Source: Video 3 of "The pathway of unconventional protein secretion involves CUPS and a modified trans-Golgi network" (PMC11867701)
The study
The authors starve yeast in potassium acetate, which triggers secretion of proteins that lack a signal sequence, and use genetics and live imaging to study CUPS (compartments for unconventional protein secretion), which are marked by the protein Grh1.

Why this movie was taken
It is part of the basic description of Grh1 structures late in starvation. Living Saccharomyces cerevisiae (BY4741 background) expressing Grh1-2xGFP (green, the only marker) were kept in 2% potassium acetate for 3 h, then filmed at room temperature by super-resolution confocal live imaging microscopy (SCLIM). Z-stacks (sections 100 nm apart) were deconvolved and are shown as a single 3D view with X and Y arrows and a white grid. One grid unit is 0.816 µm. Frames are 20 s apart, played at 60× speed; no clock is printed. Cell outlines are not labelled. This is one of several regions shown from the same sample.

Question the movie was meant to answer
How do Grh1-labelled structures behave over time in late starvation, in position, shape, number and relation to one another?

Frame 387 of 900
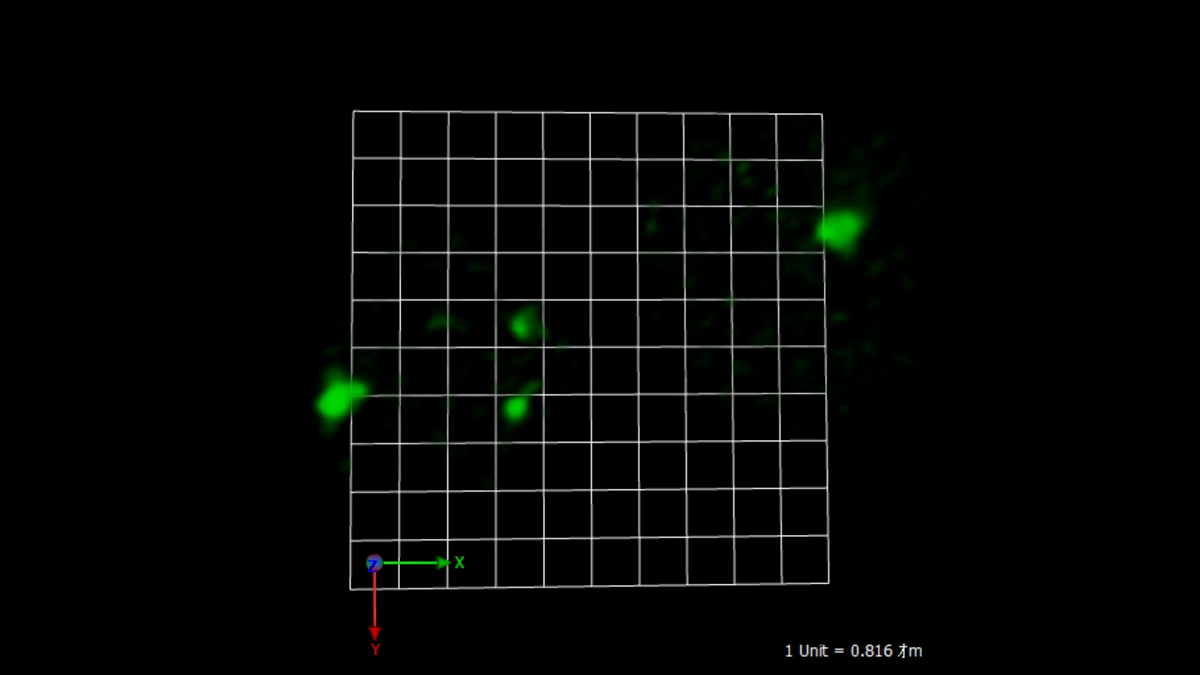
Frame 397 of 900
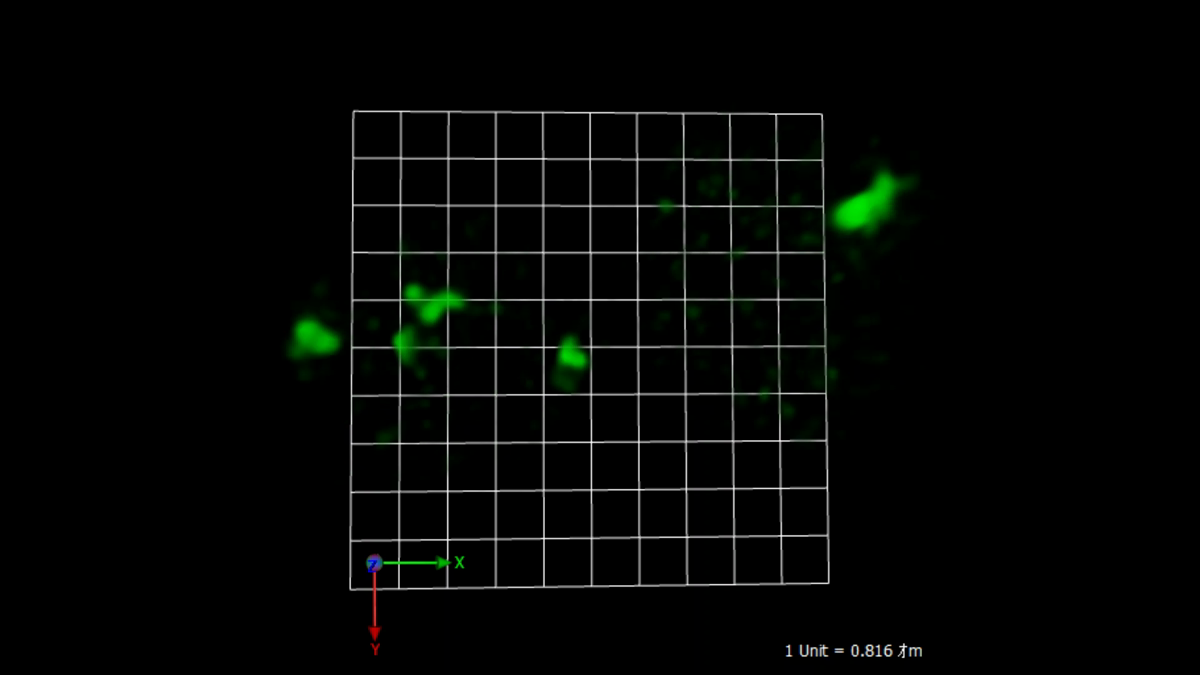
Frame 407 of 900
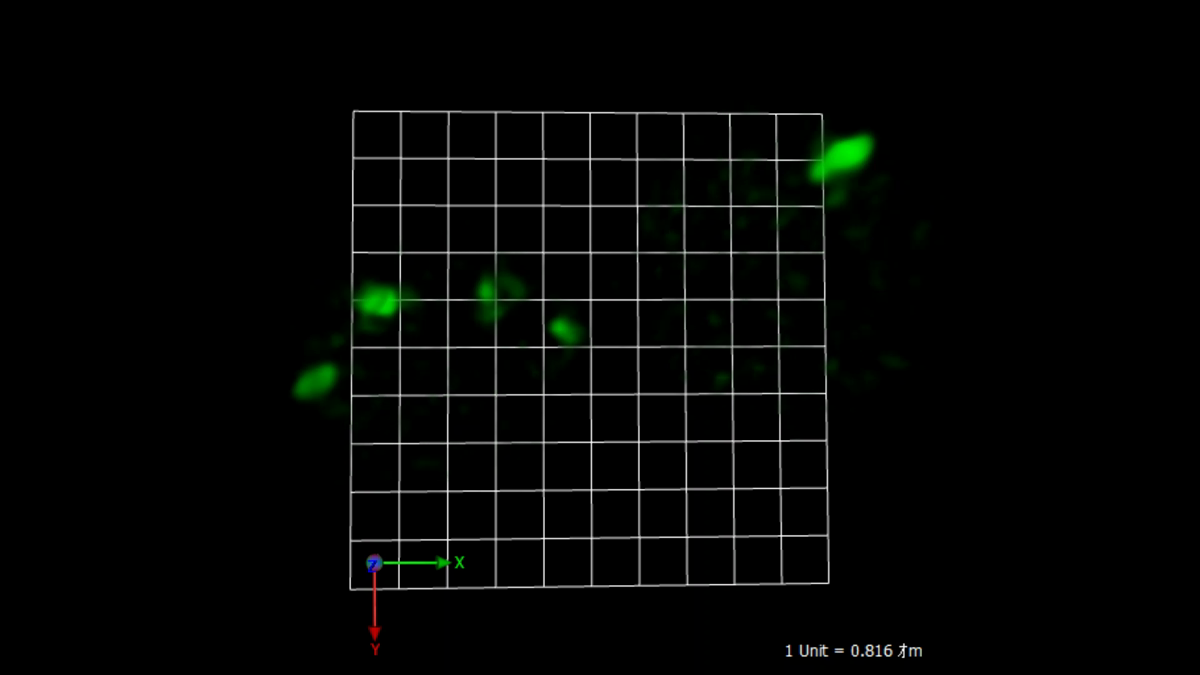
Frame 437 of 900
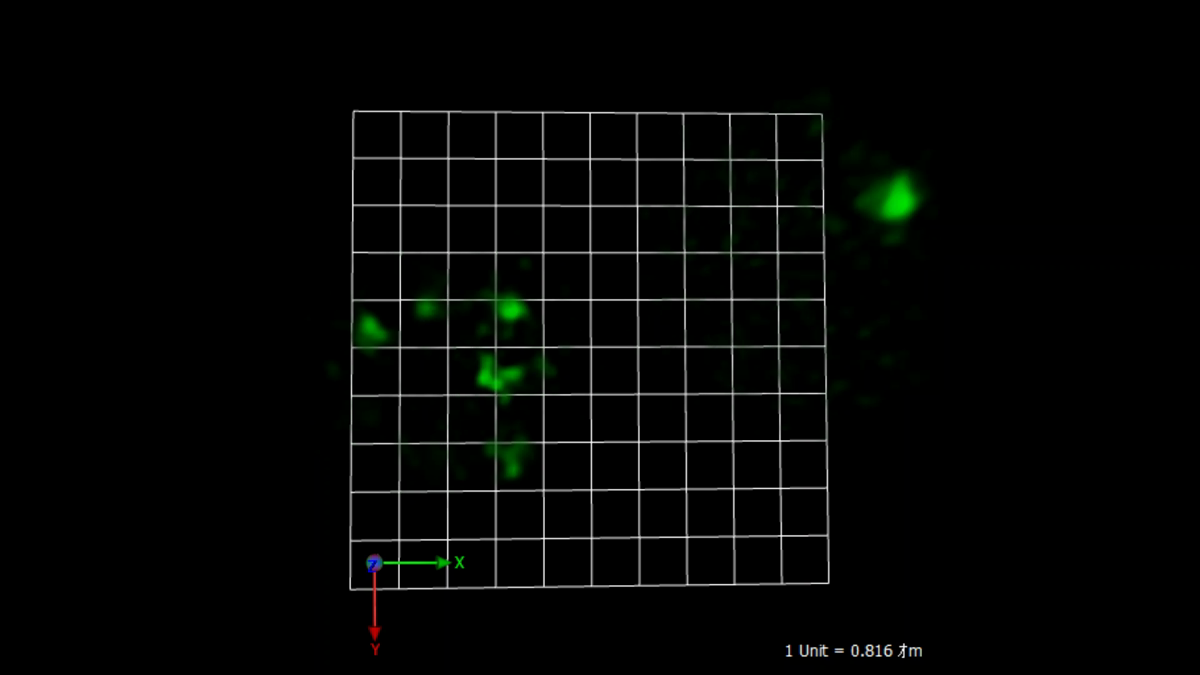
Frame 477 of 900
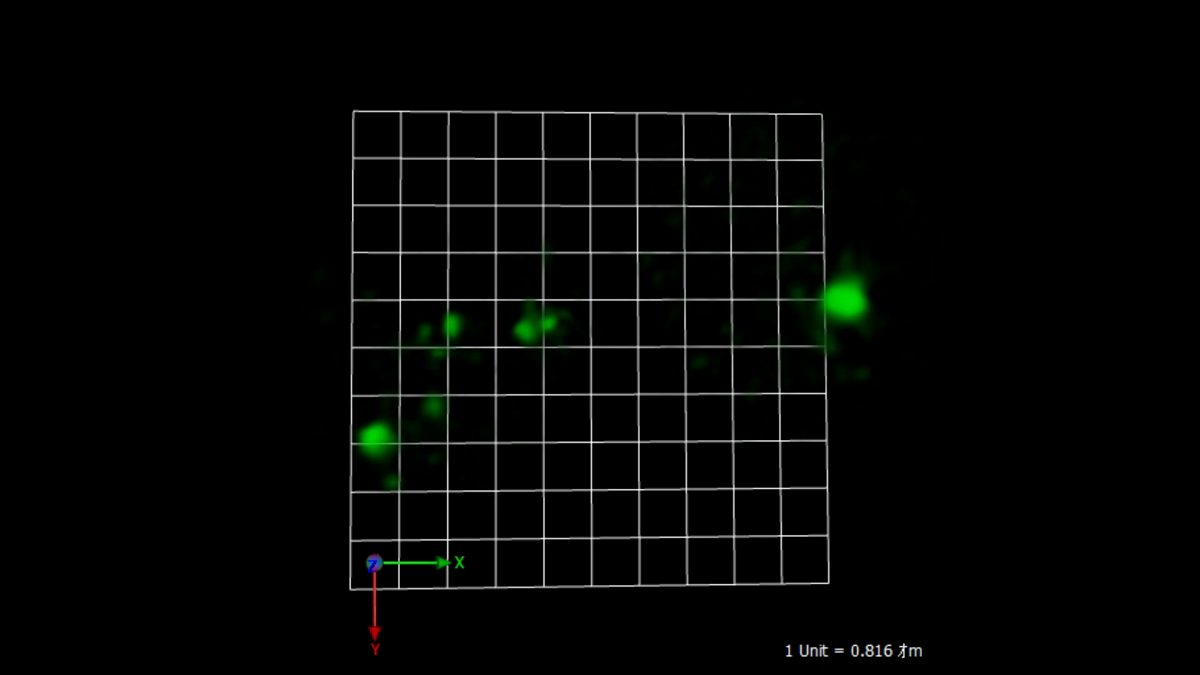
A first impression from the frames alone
CUPS switch between compact and loose, lacy forms within one 20 s step and recover. Frames show: a branched cluster with a side lobe (397) is replaced one step later by a compact banded body and an open ring (407), then by faint patches (434), then by separate compact and branched bodies (437). A rod of about 1 µm is replaced by a bright sphere at almost the same place by 477. Brightness returns each time, and earlier measurement in the summary found total signal in this cell changing by only about 16% in a typical step. Established knowledge: CUPS are described as clusters of tubules and vesicles that form over hours, and new GFP synthesis and maturation is too slow for 20 s changes. Inference: the late CUPS may be a reversibly tethered set of small membranes with a packing state that changes in seconds, rather than one continuous compartment that matures once. Depth changes and motion during the stack are not excluded.

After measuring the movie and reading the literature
Shape flips come with fast-moving, untrackable yeast spots
In two starved yeast cells, Grh1 spots look compact in one snapshot and ragged in the next, but they usually jump about a micrometre between snapshots, so the pictures cannot show that one spot loosens and recovers.

CUPS are Grh1-bearing membranes that collect in starving yeast. The first reader saw compact, ring-like, lacy and faint forms follow one another at 20 s steps and proposed a reversible packing state.

The missing and adverse tests come first. The movie has no depth data, cell outline or label that follows one body, so repacking cannot be tested directly. The one available test of my motion explanation went against it: 22 Video 3 pairs that lay within 0.25 µm changed Rg more than 180 stationary pairs (0.029 against 0.013 µm), though not solidity, and shape change did not grow with distance. Chance arrivals may explain some pairs. I lowered the motion reading to 55%.

The pictures are as described. There are 91 distinct images at regular intervals, and 397 to 407 is one step. In 2 of 2 cells, 28-30% of brightness-matched objects are ragged (112 objects), against 0-3% in 2 of 2 stationary CUPS from the same sample (179 objects). A mobile Video 1 cell is intermediate at 12% of 68. A stationary Video 2 structure is unresolved: 30% or 6% ragged, depending on how the axis arrow is handled.

What is not shown is one body switching and recovering. In cell B, 60 of 71 single-object steps exceed 0.5 µm. In cell A the nearest object one step later is 0.72 µm away, modestly better than the 1.13 µm chance level. Visible brightness in the window halves, from 693 to 354, then partly returns, and the window is no more changeable than the rest.

Repacking a fixed amount of label should make peak rise as area falls. That relation is absent or weak in both Video 3 cells and clearer in the stationary CUPS. A rigid moving sphere can look ragged in a several-second z-scan, but reaching the observed 28-30% required fast motion and slow stacks, with more brightness scatter and larger size than observed. Stack time is borrowed from another paper. So real deformation or contact remains a serious rival, about 35%.

The source already reports shape change among spherical, cuplike and curved forms, with contacts and likely fusion and fission (Fig. 5 D). The nearest other paper opened, PMC4868542, shows CUPS as tubules and vesicles in fixed cells. What is left is a looseness difference between 2 mobile cells and 2 stationary CUPS, cause untested. Observation partly confirmed; packing model not supported.

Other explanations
A. Real deformation, contact or fission of mobile Grh1 membranes, as the authors read it (about 35%; may coexist). For: raggedness above brightness-matched stationary CUPS; near pairs change Rg more than stationary ones; tomograms show tubules and vesicles. Against: lineage cannot be followed; brightness of near pairs also jumps, so depth or exchange is not excluded.

B. Reversible tethered packing switching in seconds, the reader's reading (about 6%). For: compact forms return; near pairs vary. Against: no inverse size-peak relation, brightness not conserved, identity untested.

C. Camera or deconvolution noise alone (about 4%). Against: matched stationary CUPS are smoother. It still adds texture: their own shapes vary a little (Rg CV 6-7%).

D. Bleaching or focus drift: cell totals fall to 0.66 (A) and 0.41 (B), while two stationary CUPS stay at 1.03-1.07. Explains slow loss, not step-to-step shape. Display clipping may exaggerate faint states.

E. Repeated or spliced frames: no; 90 regular transitions.

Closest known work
PMC11867701 (source, opened): nearest. Reports shape change among three forms, contact and likely fusion/fission, qualitatively. It does not report seconds-scale packing and recovery, or a mobile-versus-stationary raggedness difference; that measured difference (2 cells vs 2 CUPS) is all that is left as new.
PMC4868542 (opened, passages): CLEM of CUPS as convoluted tubules and vesicles, later engulfed; same compartment, static images.
PMC10950332 (opened, passages): SCLIM of Grh1 puncta in yeast Golgi maturation; volume timing; not starvation.
PMC6703704 (opened, passages): SCLIM of yeast TGN coats fenestrating and fragmenting; other compartment, not reversible.
PMC8486111 (opened, one passage): Volocity can correct bleaching.
PMC4811765, PMC4850707, PMC9996311 (abstracts only): starvation changes cytoplasmic mobility, in both directions.

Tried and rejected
Spliced frames: rejected. Directional streaking: not shown. Larger step gives larger shape change: no. Near pairs steadier than far pairs: no, which weakens the motion reading. Window as a special episode: no. Slow rigid-body simulation: not ragged; fast motion ragged but too variable in total. Thresholded Rg versus peak: threshold-biased, so effective area with a low cut-off was used. First Video 2 shape values: contaminated by the axis arrow; overlay filled and cropped versions disagree (30% vs 6%).

